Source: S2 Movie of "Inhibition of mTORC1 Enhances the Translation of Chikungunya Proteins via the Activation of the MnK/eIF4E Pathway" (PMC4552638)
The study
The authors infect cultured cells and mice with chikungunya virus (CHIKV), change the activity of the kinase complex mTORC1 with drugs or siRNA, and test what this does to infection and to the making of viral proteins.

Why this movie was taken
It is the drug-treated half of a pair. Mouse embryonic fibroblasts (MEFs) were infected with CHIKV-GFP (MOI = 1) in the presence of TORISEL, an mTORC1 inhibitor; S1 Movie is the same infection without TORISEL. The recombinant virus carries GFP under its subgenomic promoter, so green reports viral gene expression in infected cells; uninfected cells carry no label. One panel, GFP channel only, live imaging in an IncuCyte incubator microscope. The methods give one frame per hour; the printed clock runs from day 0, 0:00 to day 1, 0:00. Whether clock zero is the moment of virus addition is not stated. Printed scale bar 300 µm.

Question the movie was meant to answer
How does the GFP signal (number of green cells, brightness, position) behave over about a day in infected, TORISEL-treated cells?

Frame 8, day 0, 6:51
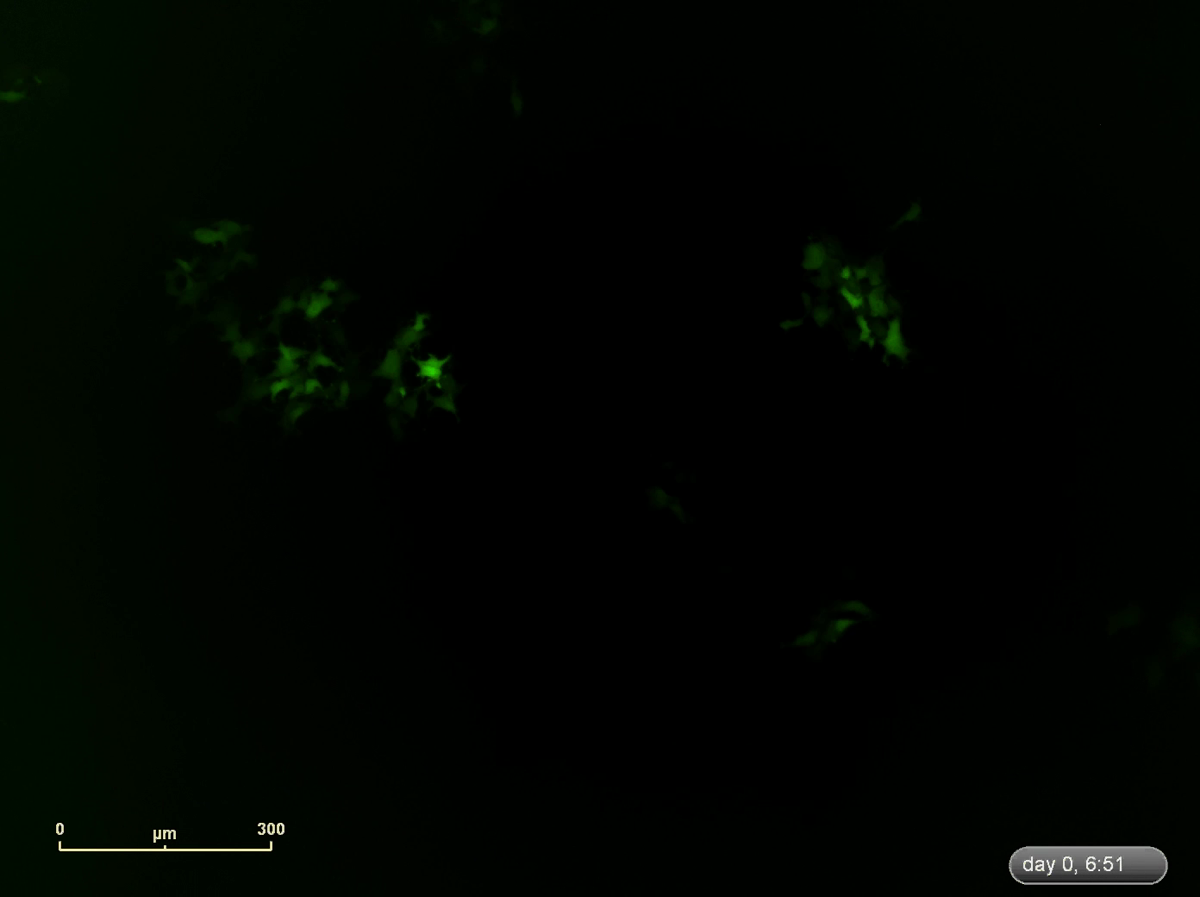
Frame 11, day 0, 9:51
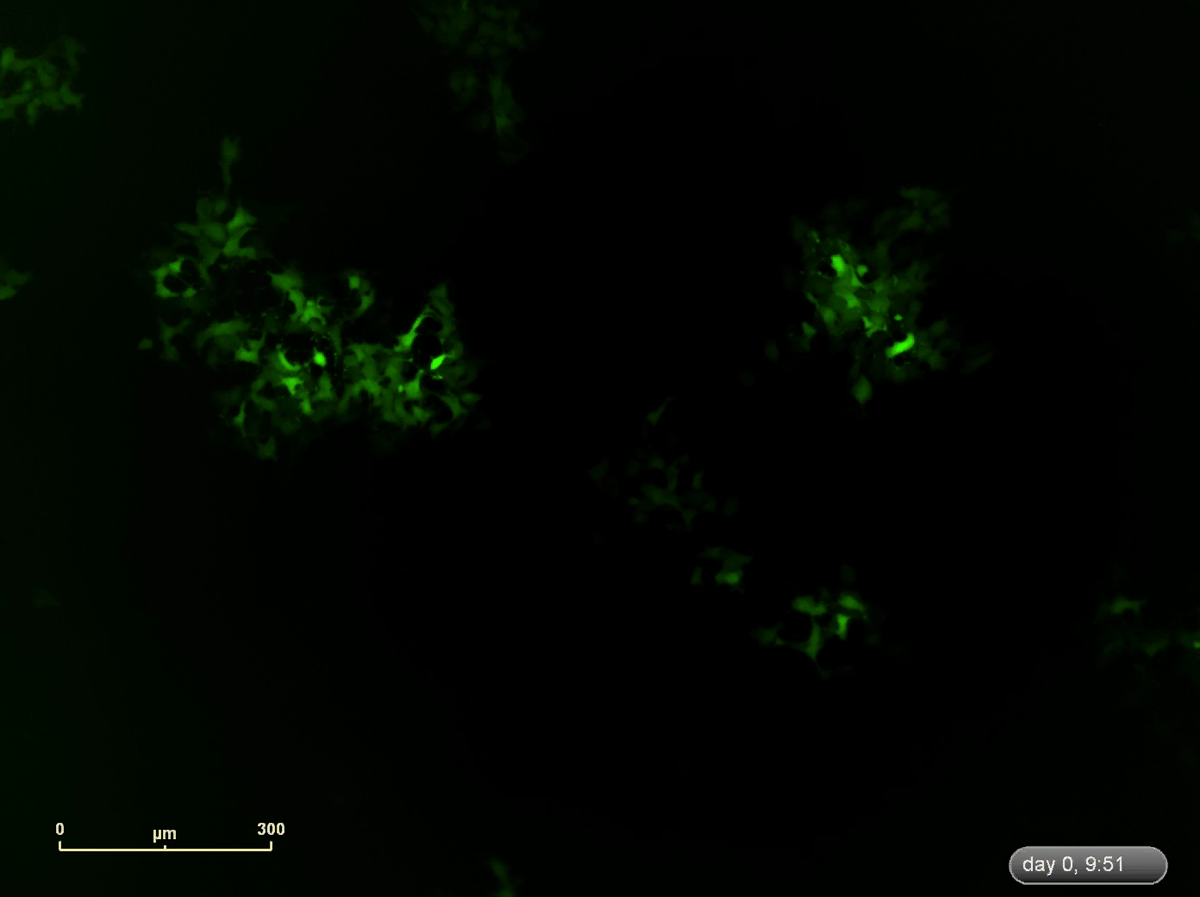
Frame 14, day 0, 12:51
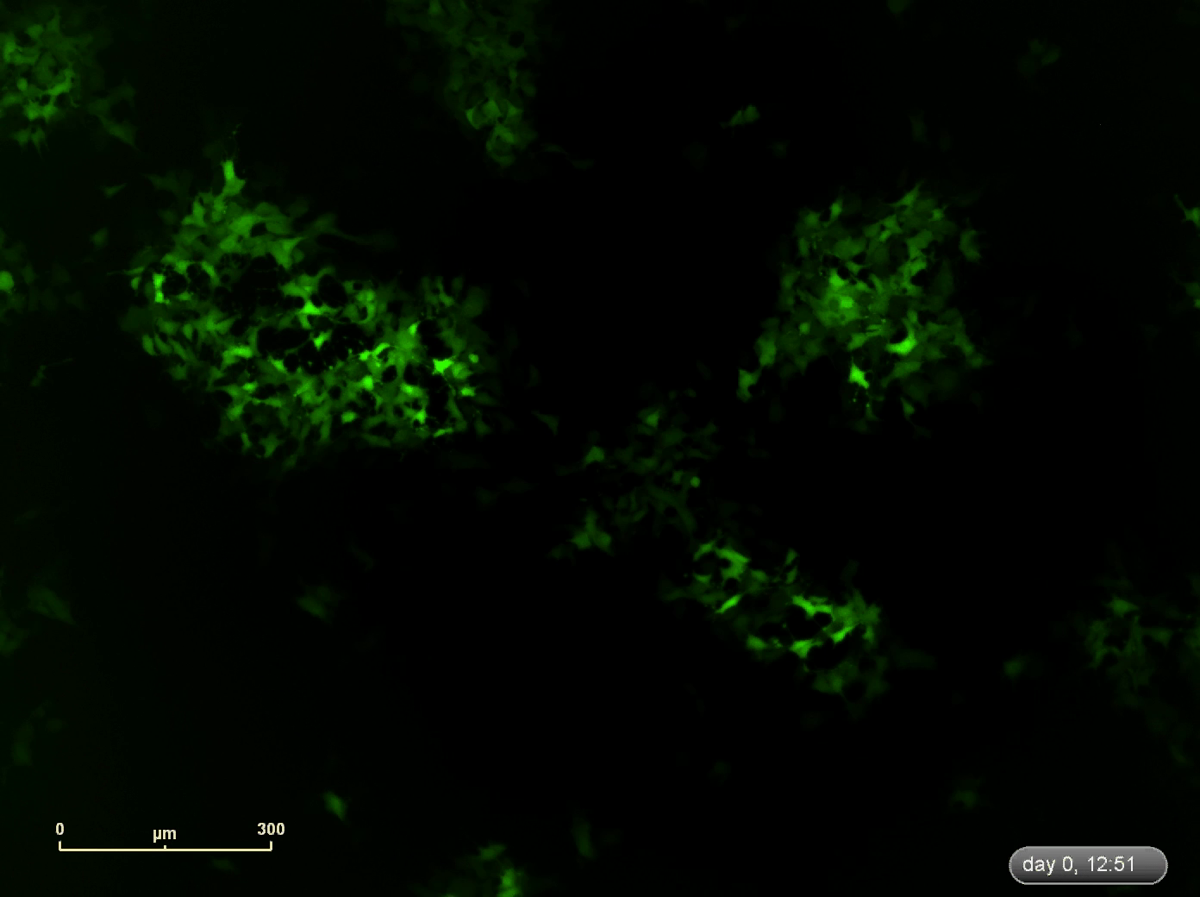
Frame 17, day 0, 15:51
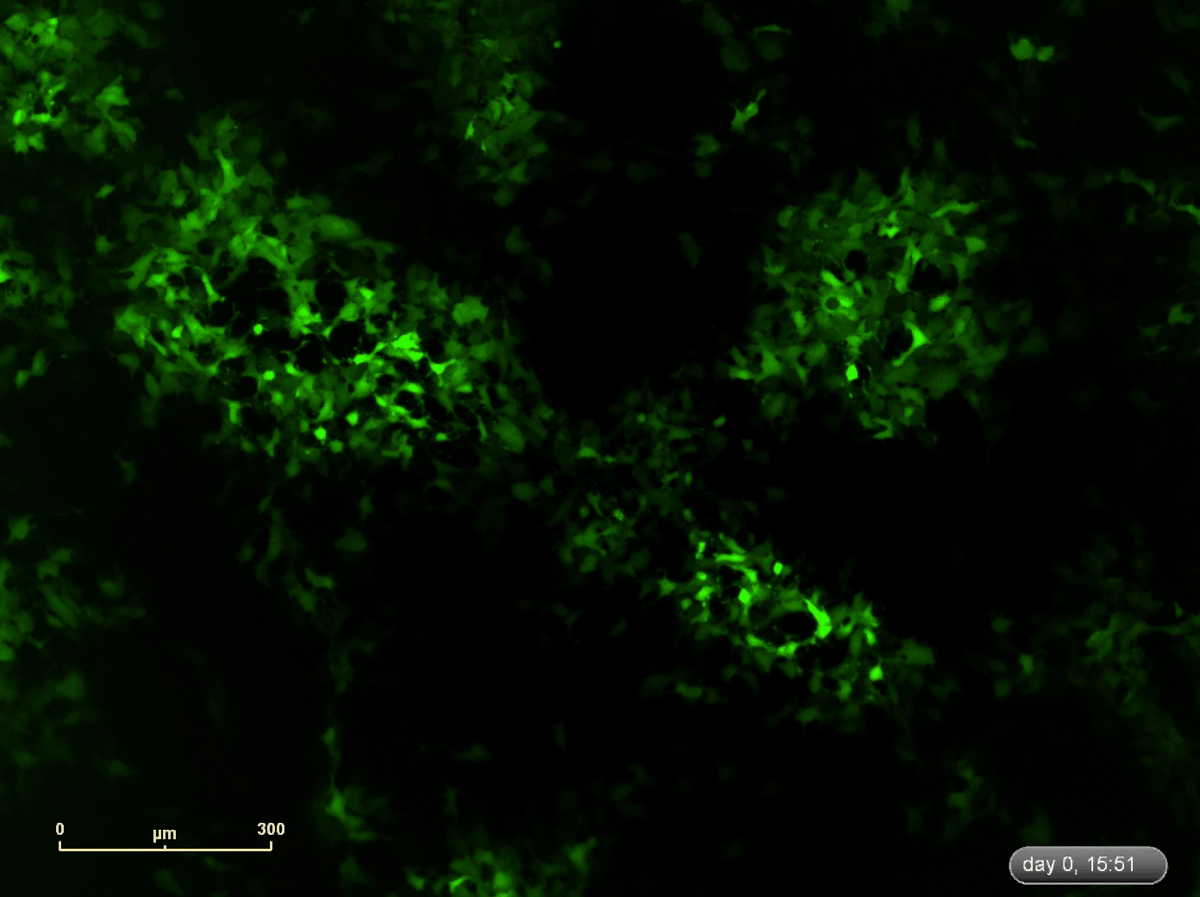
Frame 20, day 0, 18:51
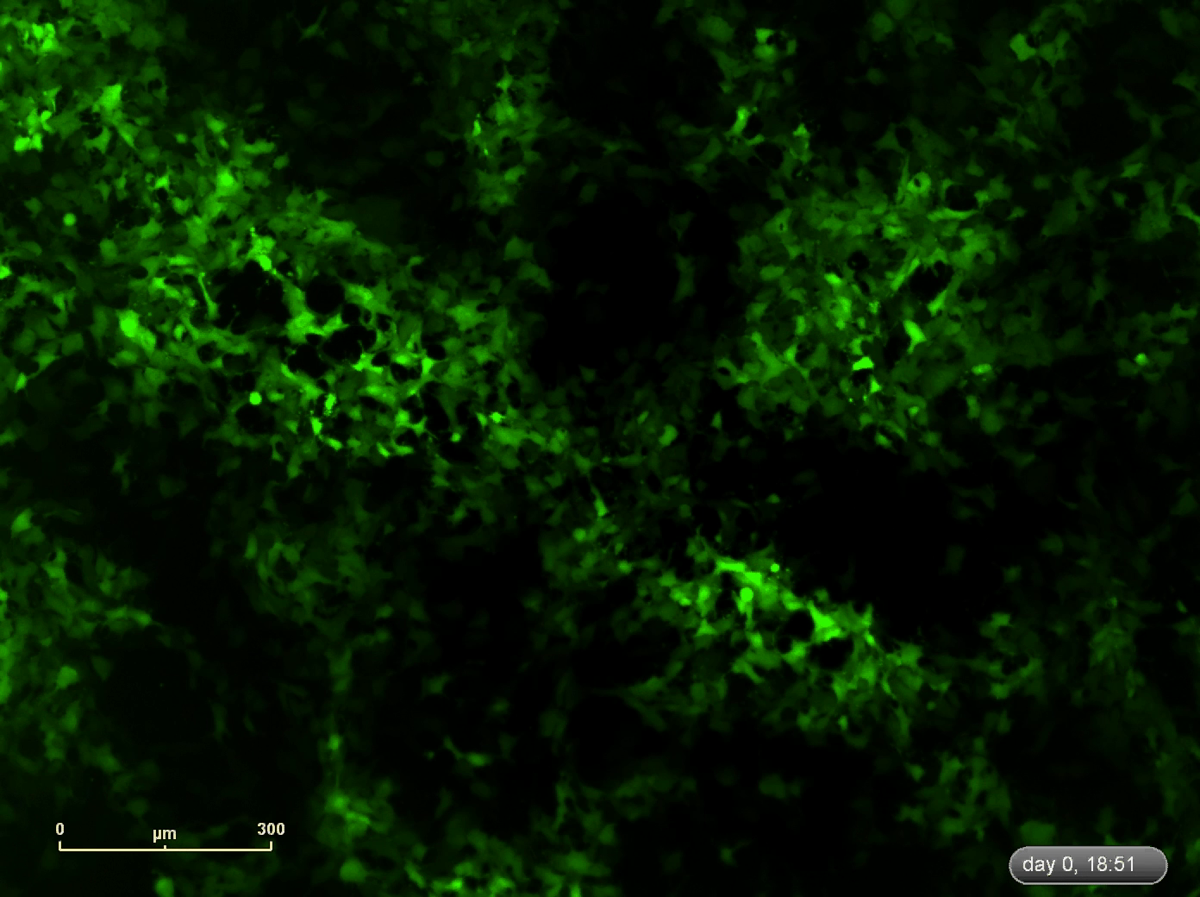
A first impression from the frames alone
TORISEL may steepen the spread rate, not only shift the infection earlier. The notes' measurements give GFP-positive area of about 2% at 6:51, 6% at 9:51, 27% at 15:51 and 61% at 20:51, so doubling slows from about 2 h to 3 h to 4 h as fewer uninfected cells remain. The untreated field reached the same ~3% only at 21:51 and then about 4% at 24:00, a doubling of roughly 5 h, against about 2 h here from 7:51 (3%) to 9:51 (6%). A simple head start would give equal slopes at equal area. The difference would fit more virus released per cell, a shorter cycle or weaker host defence. It would also fit the matched brightness at equal area, if the drug affects spread more than expression per cell. Caveats: rounded values, one field per condition, threshold dependence and different local cell density.

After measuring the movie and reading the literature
MTORC1 drug makes most virus patches grow faster
In one field treated with the mTORC1 inhibitor TORISEL, 10 of 11 patches of chikungunya-infected cells widened faster than any of the 3 measurable patches in one untreated field, so infection was not merely starting earlier, and the paper's own time curves already show this steeper rise.

What could not be tested comes first: there is one field per condition, no cell-density channel, no single-cycle block and no titre per cell. Cause is therefore inferred, and foci are not independent wells.

Chikungunya infection here starts from a few founder cells and grows as patches. The first reader proposed that TORISEL makes infection accelerate rather than merely begin sooner. The pixels support the rate difference. Area doubling at equal infected area is 1.1 vs 2.6 h at 0.25-0.5% and 1.7 vs 5.6 h at 2-4%, and the difference survives thresholds mismatched against it.

The whole-field comparison is not clean. The treated field has about 11 foci, the untreated 4-5. If patches widen steadily, more founders alone steepen total area about 1.5-fold (inference). I therefore fitted every focus that could be fitted. Ten of 11 treated foci widened at 8.4-14.1 um/h and exceeded all 3 untreated ones (3.1-5.1). One treated focus, cut by the field edge, grew at 4.0 and overlaps the untreated range; two more untreated foci stayed too small to fit. Away from edges it is 6 of 6 treated against 2 of 2 untreated.

A simple head start does not explain this. First founders are visible at frames 1-2 in both movies, and 6 of 7 late-starting treated foci still grew fast, although some sit beside larger foci. Brightness at equal focus size overlaps. First new maxima come after a similar wait, but twelve are reached in 5-8 h rather than 10-14 h (5 vs 3 foci). This hints at more infections per round; a shorter cycle remains open.

The source paper already shows the central result. In Fig 4B treated and untreated curves leave baseline together, then rise at about 20 vs 6 objects/mm2 per hour at the same count (read by eye; seven experiments). S4D repeats it with actinomycin D, and S4A shows enhancement without the interferon receptor, against the weaker-defence option. Higher RNA, luciferase and titre fit more output per cell, which was not measured directly. Drug given only after 24 h had no effect, which limits any general claim about spread to the first day.

The nearest other paper opened follows an HSV1 mutant under mTOR inhibitors by IncuCyte, with a different mechanism. What is left as new is only the single-focus speed and its separation from founder number, in one pair of fields. Real, mostly ordinary, already plotted: low interest.

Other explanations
1. Head start only: about 0.03. Against: founders appear together, slopes differ at equal area and equal focus size, and published curves leave baseline together and then diverge. For: none found.
2. More founders (about 11 vs 4-5): real contributor. For constant-speed foci, slope at equal total area scales with the square root of founder number, about 1.5-1.7-fold (inference). Combined with the roughly 2.3-2.5-fold speed ratio this predicts about 3.5-4-fold; observed is 2.3-3.3-fold, so the model is only rough. It does undermine the first reader's premise that slopes at equal area are independent of founders. As sole cause 0.05, because single foci also differ.
3. Brighter cells crossing threshold sooner: as sole cause 0.05. For: paper Fig 4D, 1.8-fold MFI. Against: mismatched thresholds and overlapping brightness at equal size.
4. Weaker interferon or induced defence: about 0.07. For: the control slows with time. Against: S4 Fig, enhancement persists in IRF3/7- and IFNAR-deficient MEFs and with actinomycin D.
5. Shorter cycle: about 0.2; hourly sampling cannot separate it.
6. Field or cell-density difference: about 0.1 for direction, more for size of effect. One field each. Pixels per maximum overlap roughly, a weak proxy.

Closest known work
Nearest: PMC4552638 (source, opened). Same effect, plotted as object counts with steeper slope. Left as new: only single-focus speed and its separation from founder number, in one field per condition.
PMC6124814 (opened, passages): mTOR kinase inhibitors increase infection and spread of GFP-HSV1-dICP0 in cancer cells, followed by IncuCyte. Differs: DNA virus, rise begins at 24 h, suppressed in normal cells, attributed to eIF4E/4E-BP and reduced interferon.
PMC5805360, PMC7226951 (openings only): alphavirus activation of PI3K/AKT. PMC8057238 (opening only): rapalogs raise SARS-CoV-2 entry, a different step.

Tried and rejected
My own claim of 'no overlap' between treated and untreated foci: withdrawn after fitting all foci, since 1 of 11 treated is slow. Head start: rejected. Threshold or brightness artefact: rejected as sole cause. Founder number: kept as a contributor, not sole cause. Saturation, duplicate frames, stage jumps: checked, no bearing on the early fits. Counts of distant new green cells (peak 16 per hour treated, 0-3 untreated): not used, because a larger infected population would make more anyway. Areas after foci merge: not compared.

